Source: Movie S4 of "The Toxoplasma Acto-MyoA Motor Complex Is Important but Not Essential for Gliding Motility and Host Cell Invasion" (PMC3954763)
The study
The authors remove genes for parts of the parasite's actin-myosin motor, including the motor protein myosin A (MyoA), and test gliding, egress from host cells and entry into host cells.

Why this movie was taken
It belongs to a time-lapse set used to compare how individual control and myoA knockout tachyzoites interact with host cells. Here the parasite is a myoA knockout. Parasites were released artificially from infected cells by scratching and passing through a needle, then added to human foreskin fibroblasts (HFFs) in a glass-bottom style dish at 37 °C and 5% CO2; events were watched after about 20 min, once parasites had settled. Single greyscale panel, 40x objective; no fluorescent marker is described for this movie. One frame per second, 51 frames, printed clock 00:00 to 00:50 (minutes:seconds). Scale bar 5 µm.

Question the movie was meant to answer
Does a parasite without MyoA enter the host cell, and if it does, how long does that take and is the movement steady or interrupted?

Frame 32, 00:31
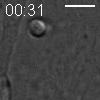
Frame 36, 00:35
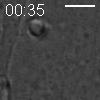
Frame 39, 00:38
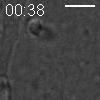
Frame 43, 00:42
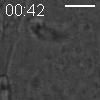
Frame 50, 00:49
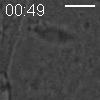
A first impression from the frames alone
Without MyoA, visible passage is fast and unbroken after a long hold. Seen: for about 35 s the cell shows no clear feeding inward. A lobe then advances about 0.4 µm/s past a near-fixed neck while the outer body empties, and the waist is gone about 10 s later. The final oval lies about a body length beyond the pre-entry front, which simple tipping up and back down would not produce. Background: MyoA is the main motor thought to drive entry. Inference: the missing motor may mainly affect the chance or timing of engaging the host, while another force (a second myosin or host membrane) can move the cell at near-normal speed once it is engaged. One cell cannot establish this, and penetration hidden under the upright body would make the true duration longer.

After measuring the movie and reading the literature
Motor-less parasite can still enter cells fast
One Toxoplasma parasite lacking its main motor sat on a cell for about half a minute and then visibly slid in within about 10-15 seconds, as the paper already reports for some such parasites; whether nothing entered during the wait cannot be seen.

First, what counts against the claim. A long hold with no entry is not shown. A pointed bulge sits near the later entry point from about 7 s. At 24 s the parasite snaps upright and is then seen end-on; about 70% of its summed brightness is lost by 33 s, before any lobe shows, while a static object in the field keeps its look. Sinking or tilting fits that loss. Then, at 34-38 s, just as the lobe appears, the static object changes look, so a focal shift may have set the apparent start. The only other knockout movie, S5, does not repeat the fast passage. The tests that would decide, a labelled junction and imaging in depth, cannot be run on this movie.

What survives is a fast visible step in 1 of 2 filmed knockout entries. From 36 to 46 s a faint lobe extends beyond a nearly fixed neck at about 0.4 µm/s, quicker at first and slower after 43 s, while the outer body drains away. After the focus reference has settled, from 38 to 44 s, the front still advances about 2.7 µm, so refocusing alone does not explain it. The end state resembles the control's. In the one control, S3, the front moves at about 0.19 µm/s over 15 s. With one cell each and a tilted body, this cannot show that the knockout is faster.

The proposed meaning, that MyoA mainly sets when the parasite engages while another force moves it normally, is partly supported. This cell suggests fast passage is possible. But S5 is slow in the passage itself: a lobe is visible by about 03:08-03:24 and entry ends near 08:36-08:48. Of 27 knockout entries in the paper, the majority are described as stop-and-go, ranging from about 25 s to almost 10 minutes. A later study of 300 MyoA-null entries found 64-1,413 s and host actin-driven membrane folds pushing the parasite in. So loss of MyoA harms passage as well as engagement. Nothing in this unlabelled movie identifies the force.

The finding is already in the source paper: the movie's title calls its kinetics comparable to the control, Figure 2H shows this same cell, and the text concludes that a step before junction formation is delayed and that MyoA-independent force can drive entry at similar speed. What is left is a one-cell front speed and a caution that upright pose and focus hide the true onset. That is a technical note, not a new result.

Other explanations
Likelihoods overlap; several can contribute together.

1. Hidden vertical penetration from about 24 s, the internalised front then tipping into the image plane. For: upright body, brightness loss from 25 s with a stable focus reference, early speed burst. Against: the outer body keeps shrinking after 36 s. About 50% as a substantial contributor; about 15% as the main cause of the lobe's movement.

2. Refocusing reveals an already present internal part. For: static object changes look at 34-38 s. Against: the front advances about 2.7 µm from 38 to 44 s after the reference has settled. About 35% for shifting the apparent onset; about 5% as a full explanation.

3. Penetration already begun at about 7-23 s (bulge). For: it lies near the later neck. Against: no clear growth; may be the apical tip. About 20%.

4. Host membrane folding over the parasite (PMC5101828). For: known MyoA-null route; a faint bright protrusion at 31-36 s. Against: no membrane marker; their entries took 64-1,413 s. About 25%; compatible with the main reading.

5. No entry, only tipping up and down. Against: fixed neck, emptying body. Under 5%.

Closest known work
- PMC3954763 (source, opened): nearest; same cell, same conclusion. Left over: a front speed for one cell and the warning that pose and focus hide the onset.
- PMC5101828 (BMC Biol 2016, opened in part): 300 MyoA-null entries timed by body constriction, 64-1,413 s, mean 267 s, against 29.8 s for controls. Host actin-driven ruffles push the parasite through a normal junction; blocking host actin dynamics cuts entry from 27.7% to under 2%. Same: MyoA-independent, host-supplied force. Differs: no near-normal-speed MyoA-null entries.
- PMC5242020 (BMC Biol 2017, opened in part): act1 and mlc1 knockouts can enter fast; myoA knockouts are more strongly slowed. Same: fast entry possible without motor parts. Differs: other genes.
- PMC4231161 (MyoC-MyoA plasticity; title and opening only, not opened): a lead for the second-myosin idea.

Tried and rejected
- Drift or splicing as the source of the lobe: rejected.
- Stable focus throughout: rejected; the reference changes at 34-38 s.
- Focus alone as the source of the lobe: rejected, the front moves on after the reference settles.
- First front tracker caught background dust in the control; rerun with bounded range.
- Automatic dark-area tracking in S5 merged with debris; not used. S5 timing is by eye.
- Strict 35 s hold: unproven.
- 'MyoA affects only engagement': rejected on S5, Fig 2G and PMC5101828.

